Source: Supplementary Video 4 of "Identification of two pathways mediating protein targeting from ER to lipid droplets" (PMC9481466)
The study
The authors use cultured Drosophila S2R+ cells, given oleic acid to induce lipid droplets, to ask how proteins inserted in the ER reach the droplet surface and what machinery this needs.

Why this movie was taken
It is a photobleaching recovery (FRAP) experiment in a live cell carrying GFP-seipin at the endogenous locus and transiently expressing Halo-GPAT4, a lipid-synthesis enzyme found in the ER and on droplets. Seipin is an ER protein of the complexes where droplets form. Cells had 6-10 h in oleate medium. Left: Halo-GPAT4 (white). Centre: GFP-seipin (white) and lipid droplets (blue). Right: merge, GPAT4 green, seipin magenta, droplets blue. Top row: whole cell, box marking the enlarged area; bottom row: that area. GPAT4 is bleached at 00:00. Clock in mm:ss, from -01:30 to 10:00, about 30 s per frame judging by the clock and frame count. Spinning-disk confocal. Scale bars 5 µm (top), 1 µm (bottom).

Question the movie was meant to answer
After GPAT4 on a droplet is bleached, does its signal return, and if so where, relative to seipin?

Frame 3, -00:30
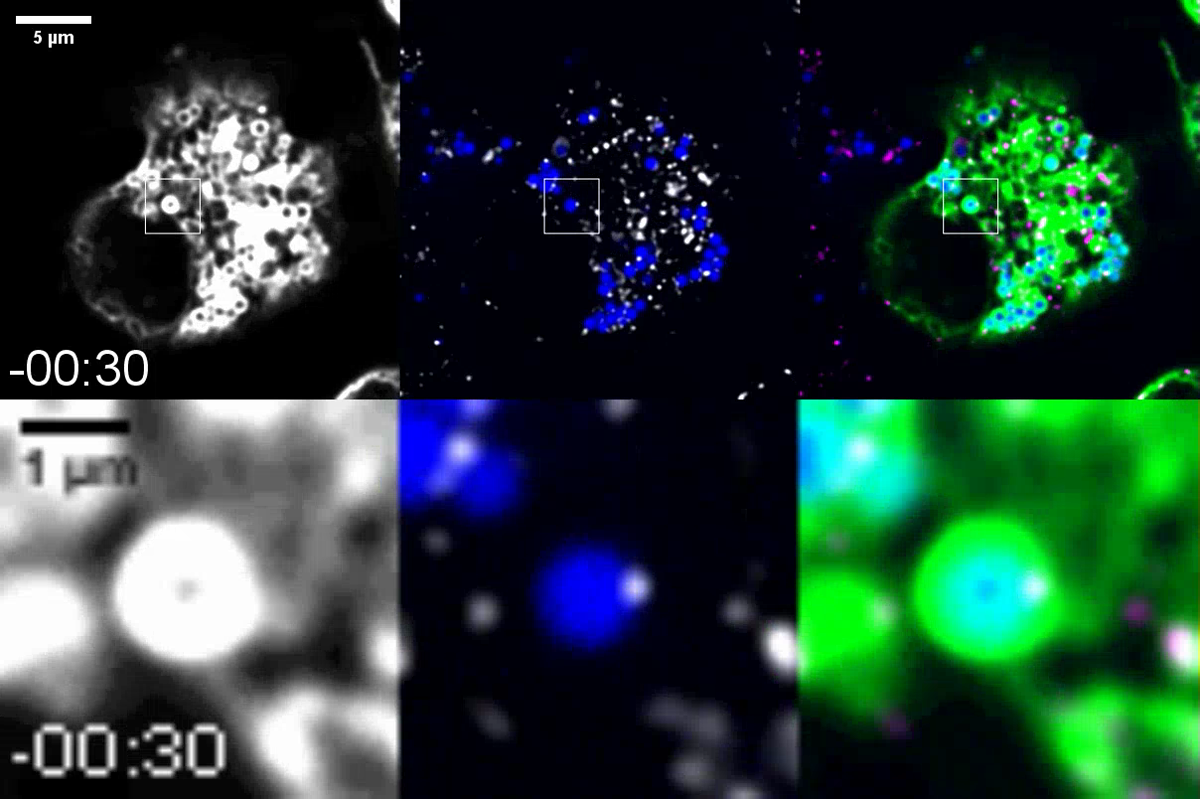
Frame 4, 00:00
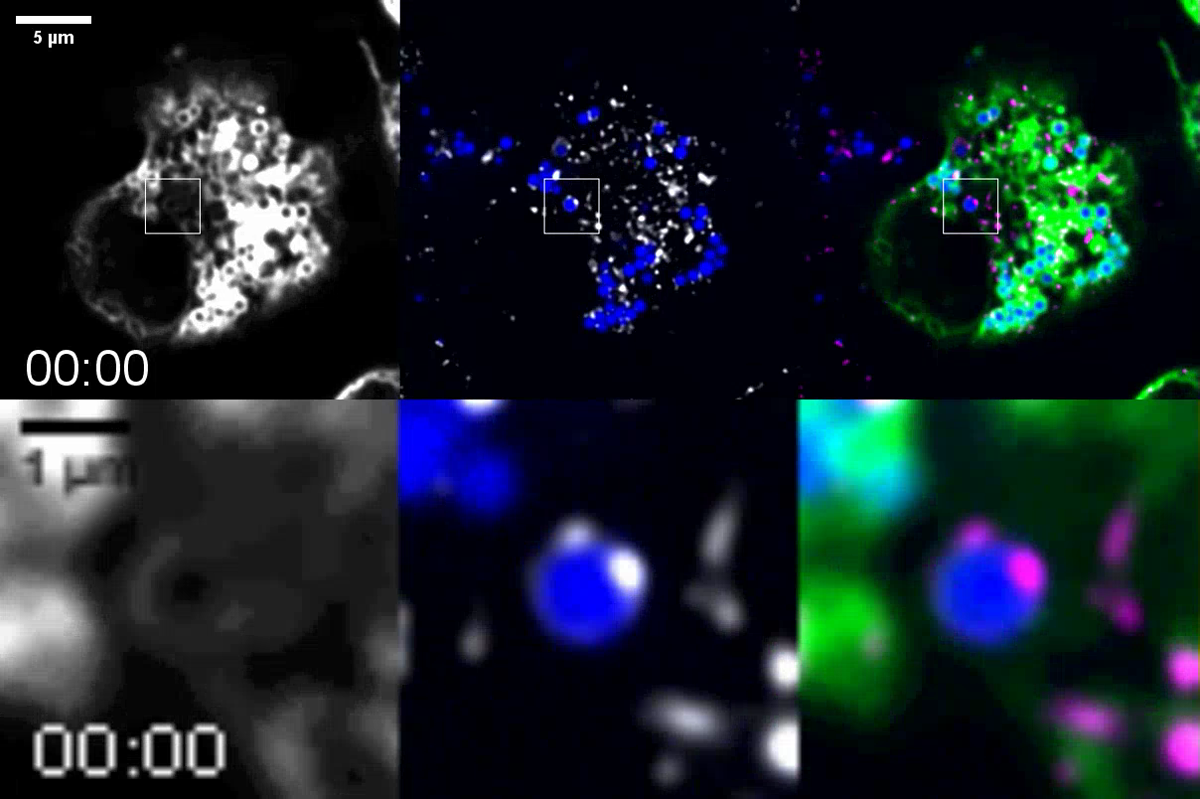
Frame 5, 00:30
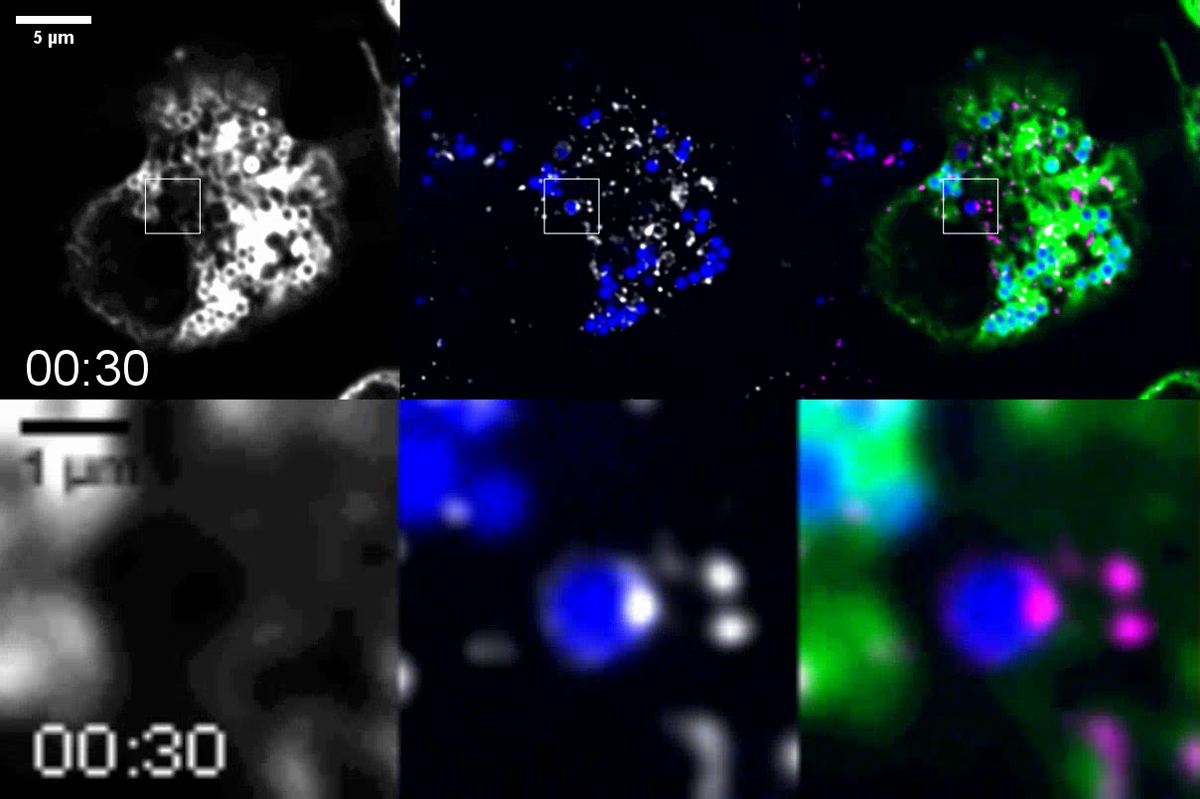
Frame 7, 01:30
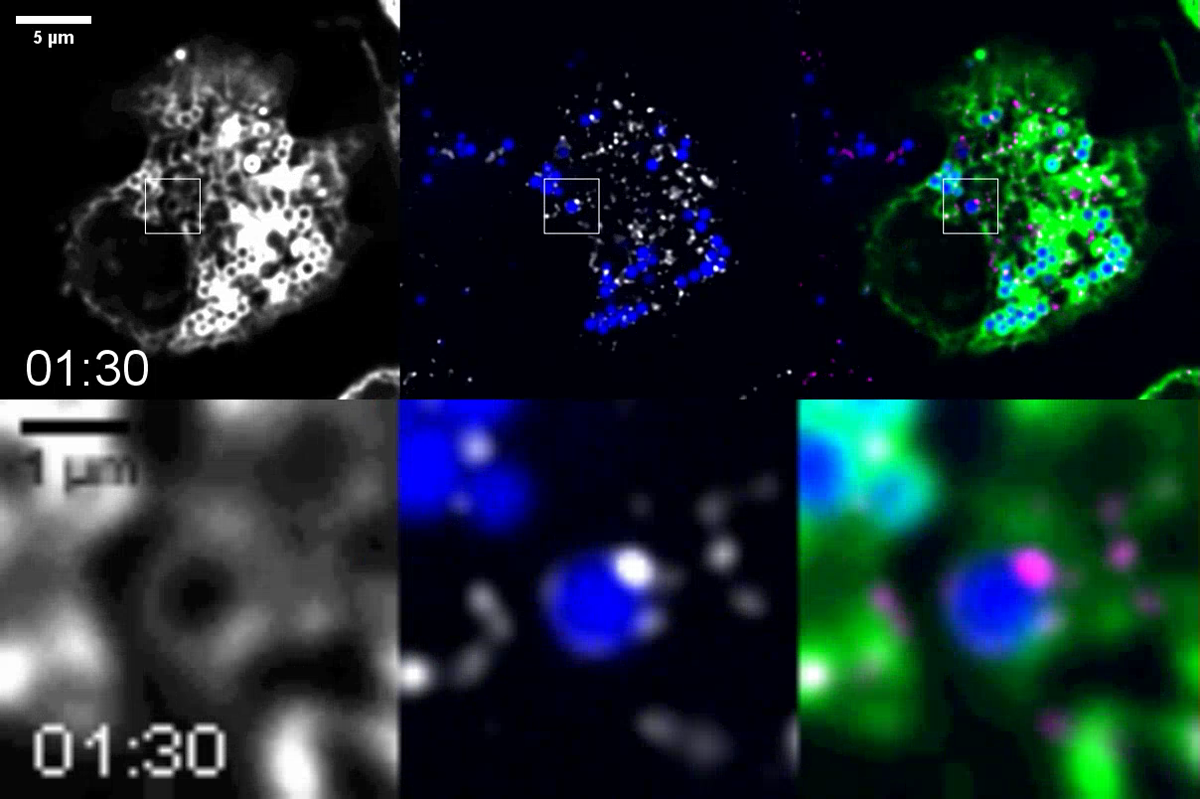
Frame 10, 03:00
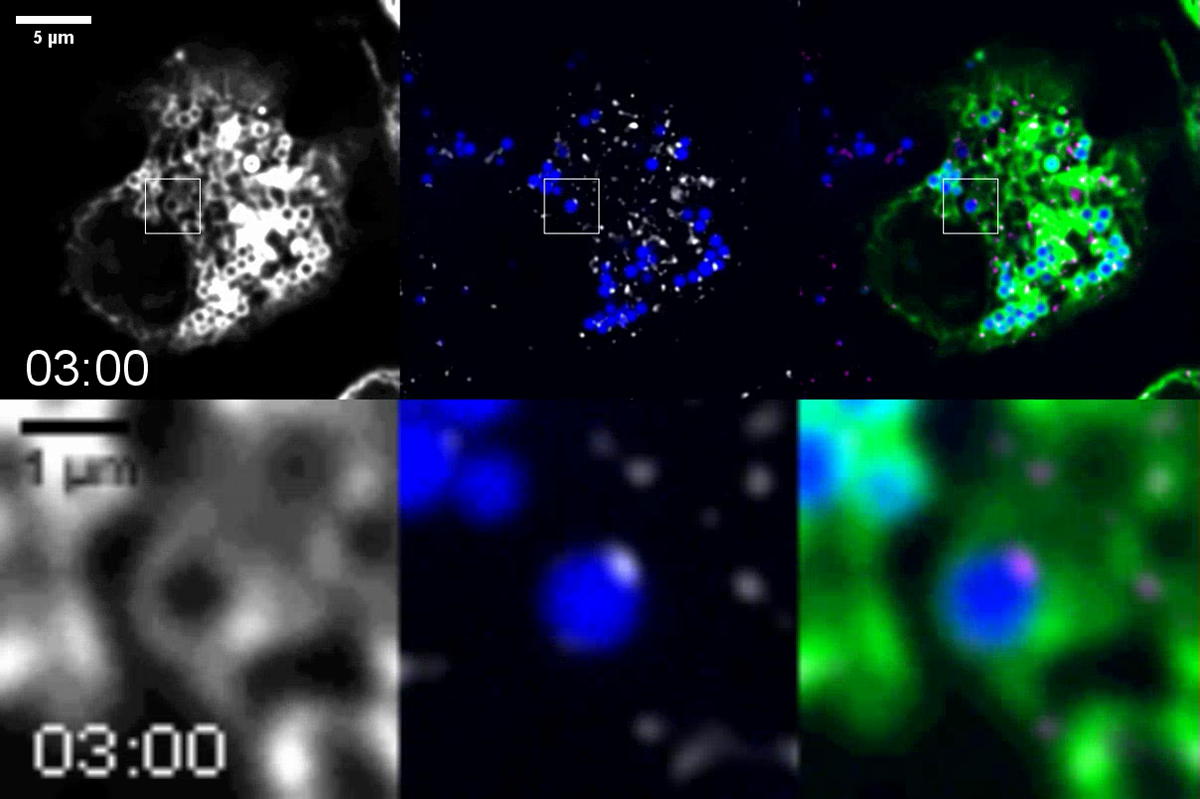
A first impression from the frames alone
GPAT4 returns at two recurring sites that flank the main seipin focus rather than coincide with it. Seen: at 01:00 the first returning GPAT4 beside the droplet lies in two places, one on each side of the seipin-bearing sector. Both places are bright again at 02:00, 06:30-07:00 and 09:30-10:00. The coat's tail at -00:30, before the bleach, points toward one of them. Inference: these may be fixed ER approaches to the droplet, already present before bleaching, and not random overlap of passing ER. Two stable entry regions beside, but not at, a seipin focus is what separate ER bridges would predict. Tightly apposed ER that never fuses with the monolayer would look the same.

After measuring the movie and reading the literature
Two bright GPAT4 patches beside one seipin spot
On one bleached fat droplet the returning enzyme was brightest in two patches on either side of a seipin spot, but a second droplet shows the opposite, their steadiness is no greater than that of the surrounding ER, and the authors already report recovery away from seipin.

GPAT4 makes lipid in the ER and on mature droplets. The question was whether, after bleaching, it returns at two fixed places flanking the seipin focus. The decisive test, an ER marker over many droplets, cannot be run here, and the one comparable droplet goes against the rule.

The pattern itself is in the pixels of this movie. Around the droplet, a lower-right lobe stands at 315-340 degrees in 20 of 20 frames from 00:30 to 10:00. An upper lobe is present in 14 of 20. The main seipin focus lies between them, and the brightest GPAT4 is within 30 degrees of it in 0 of 19 frames. A tail at the bearing of the lower-right lobe exists before the bleach. GPAT4 is not scarce at seipin, however: it sits at the middle of the ring's range, as random angles would.

The claim of fixed entry sites is weaker than it looked. The lobes keep their angles, but 42 of 87 circles placed elsewhere in the field and moved in the same way keep theirs as well, and the neighbouring ER shifts with the droplet. My earlier, unmatched test had suggested otherwise and is withdrawn. So is the argument that the lobes lie outside the coat, which is mostly a centring offset.

Cause is inferred. The upper lobe never exceeds clean coat plus the brighter tenth of nearby ER (0 of 18 frames), so overlap suffices. The lower-right lobe exceeds that in 11 of 18 frames, so ordinary overlap does not: dense ER, GPAT4-rich membrane or a real junction remains possible. Published GPAT4 mobility in human cells would even out a monolayer patch in about a second, which argues against freely mobile coat. Light microscopy without an ER marker cannot tell joined from touching membrane.

Video 5, the same experiment, does not repeat the geometry. There the brightest GPAT4 lies within 30 degrees of seipin in 11 of 17 frames, more than random angles would give. That droplet moves and touches others, so it is an imperfect counterexample, but flanking cannot be called a rule.

The main idea belongs to the authors. Text, legend and review reply report recovery through many apparent connections independent of seipin, and Fig. 6a marks this droplet, with one arrowhead near the lower-right lobe and none at the upper. Earlier work modelled 5-9 connections per droplet. What remains new is a measured description of one droplet: one steady lobe and one intermittent lobe, cause unknown.

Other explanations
1. ER-droplet bridges at these flanks (about 25%, mainly for SE). For: SE steady in 20 of 20 frames, a pre-bleach tail at its bearing, SE brighter than simple overlap in 11-17 of 18 frames. Against: N intermittent and within overlap brightness; persistence not above shams; Video 5 shows GPAT4 near seipin in 11 of 17 frames. A bridge also does not by itself predict a standing lobe in a mobile monolayer.
2. Immobile or nano-confined GPAT4 on the monolayer (about 10%). For: GPAT4 is nano-confined on droplets in human cells; the radial argument against this is now withdrawn. Against: would need effective mixing several hundred-fold slower.
3. Bleach-edge, registration or display artefact (about 5%). For: saturation, channel shift, clipping. Against: lasts 9 min and measured around each channel's own centre.
4. GPAT4 excluded from the seipin sector: not supported. Percentile 0.52 in the main movie, 0.73 in Video 5.

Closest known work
Nearest: PMC9481466 (source, opened): same droplet and same claim of recovery away from seipin. Left as new: only the angle-by-time description of this one droplet.
PMC3913038 (Wilfling 2014, passages opened): GPAT4 reaches Drosophila droplets by ER bridges, modelled as 5-9 per droplet. Same: several sites. Differs: no seipin-relative position in the passages read.
PMC13278972 (Mizrak 2026, passages opened): LiveDrop in human cells enters at similar subregions, read as one site, through seipin-rich regions. Same: recurring entry. Differs: cargo, cell, seipin use.
PMC5035145 (Wang 2016, passages opened): seipin foci on droplets and late GPAT4 targeting; no entry-site FRAP in the passages read.
PMC3727400 (Wilfling 2013): not in the open collection.

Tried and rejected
My first sham test (0 of 87 as stable) compared a co-moving droplet with fixed shams and was unfair; the matched test reversed it (42 of 87). Two of three dark holes tracked in the same inset also gave r = 0.95. The phase-correlation drift estimate was quantised to zero in x in most frames, so only its y result is useful. The outward radial shift was rejected as mostly centring. My average-based statement that coat plus ER accounts for both lobes was narrowed to N after frame-by-frame counting. Automatic tracking in Video 5 failed at frames 5-6 and was reseeded by hand; hole-based registration there was unusable. Recovery as a fraction of pre-bleach was not computed because the coat was saturated.

